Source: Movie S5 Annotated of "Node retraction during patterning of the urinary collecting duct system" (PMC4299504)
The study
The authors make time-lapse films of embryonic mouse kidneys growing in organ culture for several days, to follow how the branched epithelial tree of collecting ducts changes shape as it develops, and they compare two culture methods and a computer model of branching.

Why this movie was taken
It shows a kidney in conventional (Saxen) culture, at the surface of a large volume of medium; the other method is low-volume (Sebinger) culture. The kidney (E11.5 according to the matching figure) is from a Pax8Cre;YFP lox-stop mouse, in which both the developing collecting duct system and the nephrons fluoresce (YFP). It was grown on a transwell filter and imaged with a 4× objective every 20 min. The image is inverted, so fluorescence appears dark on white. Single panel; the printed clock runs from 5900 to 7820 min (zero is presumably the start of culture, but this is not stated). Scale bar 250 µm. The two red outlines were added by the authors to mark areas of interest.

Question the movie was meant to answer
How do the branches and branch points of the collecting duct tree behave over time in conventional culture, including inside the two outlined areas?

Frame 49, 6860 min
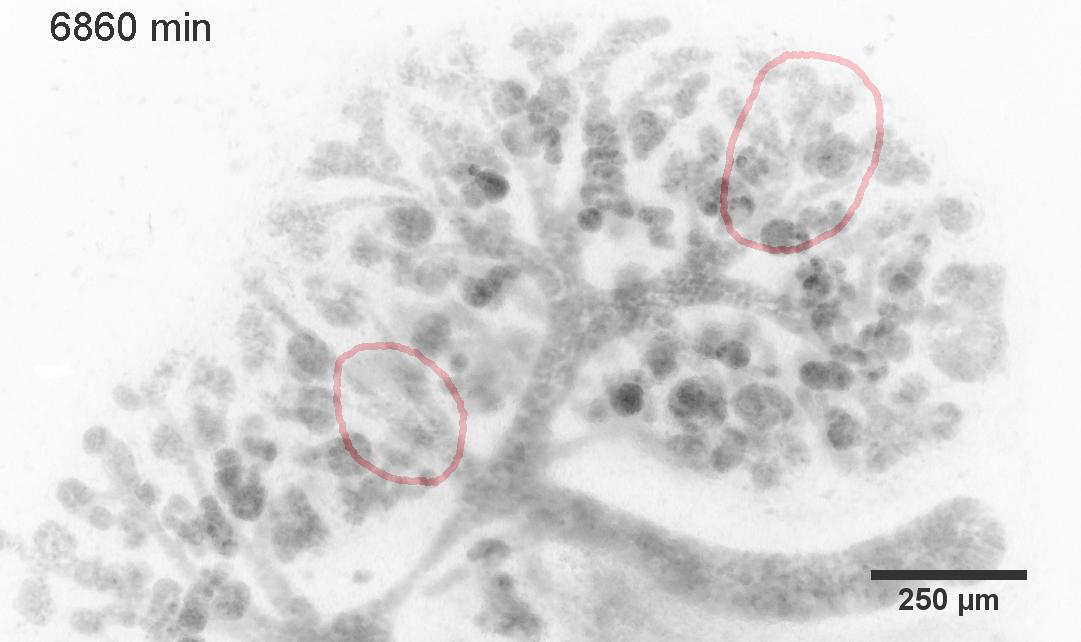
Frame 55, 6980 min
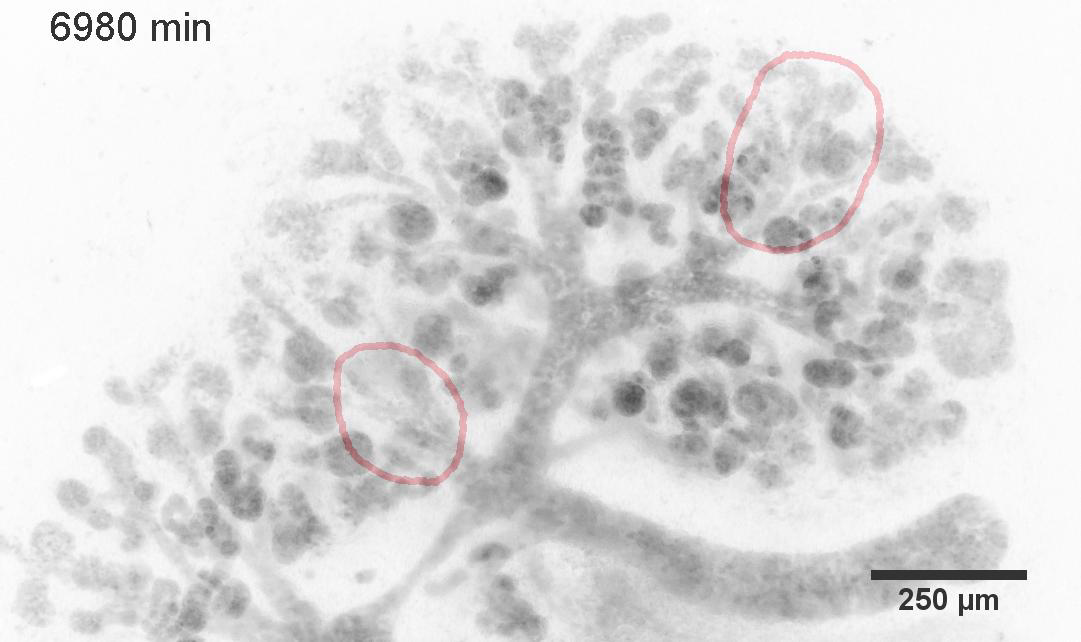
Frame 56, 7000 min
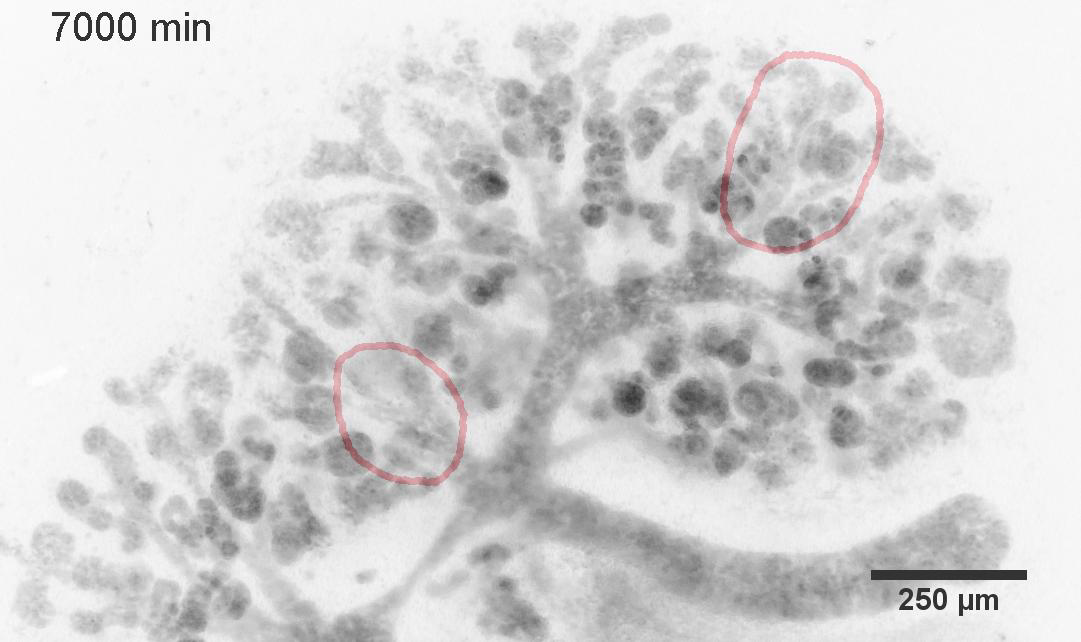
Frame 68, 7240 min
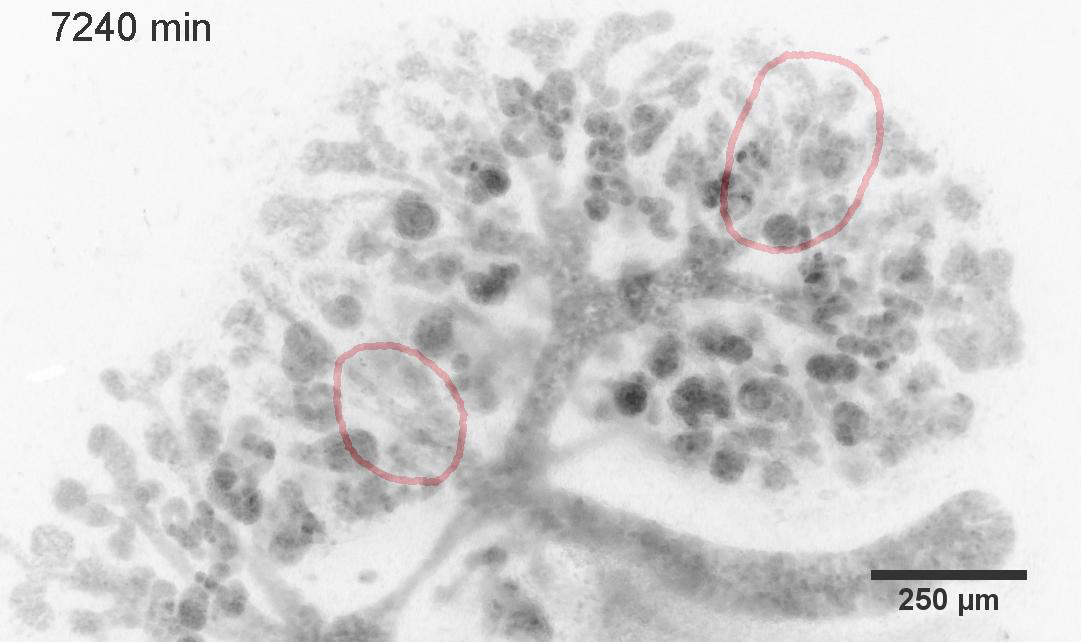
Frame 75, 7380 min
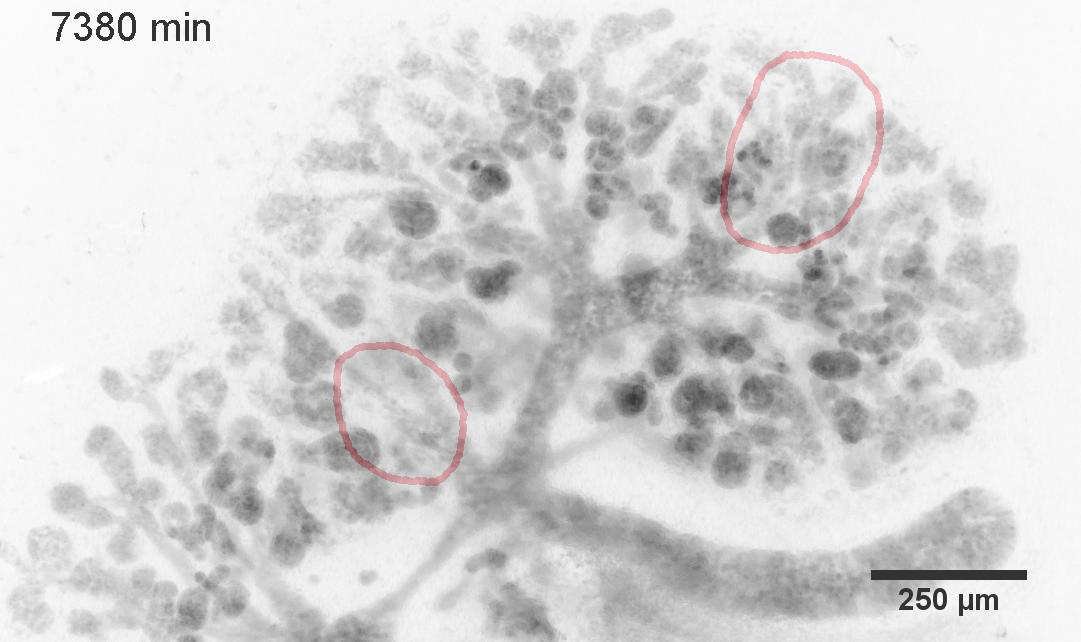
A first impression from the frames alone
A branch point moves back toward the trunk, leaving two long, nearly parallel daughter ducts. Frames: patchy slanting streaks resolve into two thin ducts with a pale gap between them. The trunk-side end of the gap advances by about 50 µm (my notes' estimate), with a pause around 7400-7560 min. The gap persists through the global brightness steps. Established: ureteric trees are usually described as growing by tip branching and duct elongation. Inference: the node slides down its stalk, so daughters lengthen at the expense of the shared segment and the tree is remodelled after branching. The one-ended advance is hard to get from focus alone, but overlapping ducts in depth are not excluded.

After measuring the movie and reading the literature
Kidney duct branch point retreats toward the trunk
In a cultured mouse kidney a fork in the urine-duct tree moves back toward the trunk, leaving longer, nearly parallel ducts; this is the paper's own headline result, and the authors mark a retreating fork inside this same ring with an arrow.

What could not be tested comes first. These wide-field films cannot prove that the two ducts meet in one plane, or that cells move with the branch point. My test of whether the duct wall carries the branch point came out undecided: edge and wall speeds agree within 2 µm/h in 10 of 20 comparisons, mostly at the lower gap.

The observation itself is largely right. Inside the deeper ring a patchy slanting bundle opens into thin, nearly parallel ducts, and the trunk-side ends of the pale gaps move toward the trunk. The upper end advances about 48 to 60 µm, the lower about 19 to 37 µm, depending on how the edge is defined. Edges jump or run backward in some stretches, notably near a brightness step at frame 56. The reported pause at 7400-7560 min is not there: both edges advance by both definitions.

The longer film of the same kidney settles the anatomy better. The branch is an open Y at 3860 min and closes progressively, so retraction starts well before frame 49. Drift does not account for it, although the junction itself moves a little. Depth overlap adds patchiness but does not predict steady directed movement. A second kidney, in Sebinger culture, shows retraction at other nodes, mostly by eye.

The paper reports exactly this as node retraction: the stalk shortens, the arms lengthen and the angle narrows. Fig. 5 plots what appears to be this stalk shrinking from about 230 to 90 µm, and a supplementary page puts an arrow on a retracting node inside this ring. I opened all six figures and all three supplementary PDFs. The finding is not new.

One thing goes beyond the text. Fine texture in the duct wall streams toward the trunk over about 45 h. Mid-stalk windows move centrally in 71 of 72 cases, 52 of them at 4 µm/h or more; at the junction 43 of 48 move centrally and none reaches 4. Synthetic data confirm the estimator. Other ducts show mixed or outward movement, so I claim this for one duct system of one kidney only. It suggests, without proving, that the stalk is drawn or compressed into the junction. Late on, however, the upper gap end outruns the wall (6.35 against 2.03 µm/h), which fits a crotch advancing through the wall at least as well.

The authors leave the mechanism open. The nearest flow I opened is the retrograde flow of lagging cells in mammary branches, a different situation. A photoconverted patch at the crotch would decide.

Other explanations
1. Overlapping ducts in depth, overlying tissue clearing, or focus: clearly contributes to patchiness and edge jumps. As the whole cause about 10%: it does not predict directed texture flow over about 45 h or the Y followed from an earlier, clearer stage.
2. Field drift or expansion: under 3% as whole cause. Junction medians are 1.0-2.3 µm/h against 4.3-5.3 mid-stalk. Before about 4500 min ureter and trunk also move at -2 to -5 µm/h, so early flow there is not separable from field motion.
3. Crotch advancing through the wall (unzipping or pillars): about 30% as mechanism. For: the late upper edge outruns the measured wall, and gaps appear inside the bundle. Against: wall texture does move inward; the authors saw no pillars.
4. Towing of the whole duct versus wall cells moving along a fixed sheath: not separable.
5. Culture-substrate artefact: the authors' caveat, not testable here.

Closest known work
PMC4299504 (opened): same finding, kidney and ring; left over as possibly new is only the wall-texture flow. PMC10300433 (opened at passages): retrograde flow of lagging cells in elongating mammary branches, interrupted at branch points; here texture moves toward the trunk in the laboratory frame, in older kidney ducts. PMC8212048 (opened, searched for 'node retraction', 'Lindstr', 'pelvis': no match). PMC3219680 (abstract only): Cer1 alters ureteric tree geometry. PMC7935486 (abstract only): base-to-apex flow in cochlear duct. Djonov 2002 (not opened, as cited by the source): vascular node retraction by pillars. Seven searches found no kidney paper on wall flow with retracting nodes; a limited search of open papers.

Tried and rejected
My first statement that the crotch moves at the same rate as the wall: tested and not upheld (10 of 20). '4-7 µm/h in nearly all windows': narrowed to counts. A slow stretch at frames 57-76: dropped for the upper edge, since it averages a backward jump near the frame 56 step and a fast advance. 48-px field tracking underestimates the stalk (0.84 µm/h); kept only as a rough drift check. Main-movie windows touching the fixed red outline are biased low. A field-wide claim of inward flow: rejected, because six other tracts are mixed, several outward. Flow in the Sebinger film: unreadable.

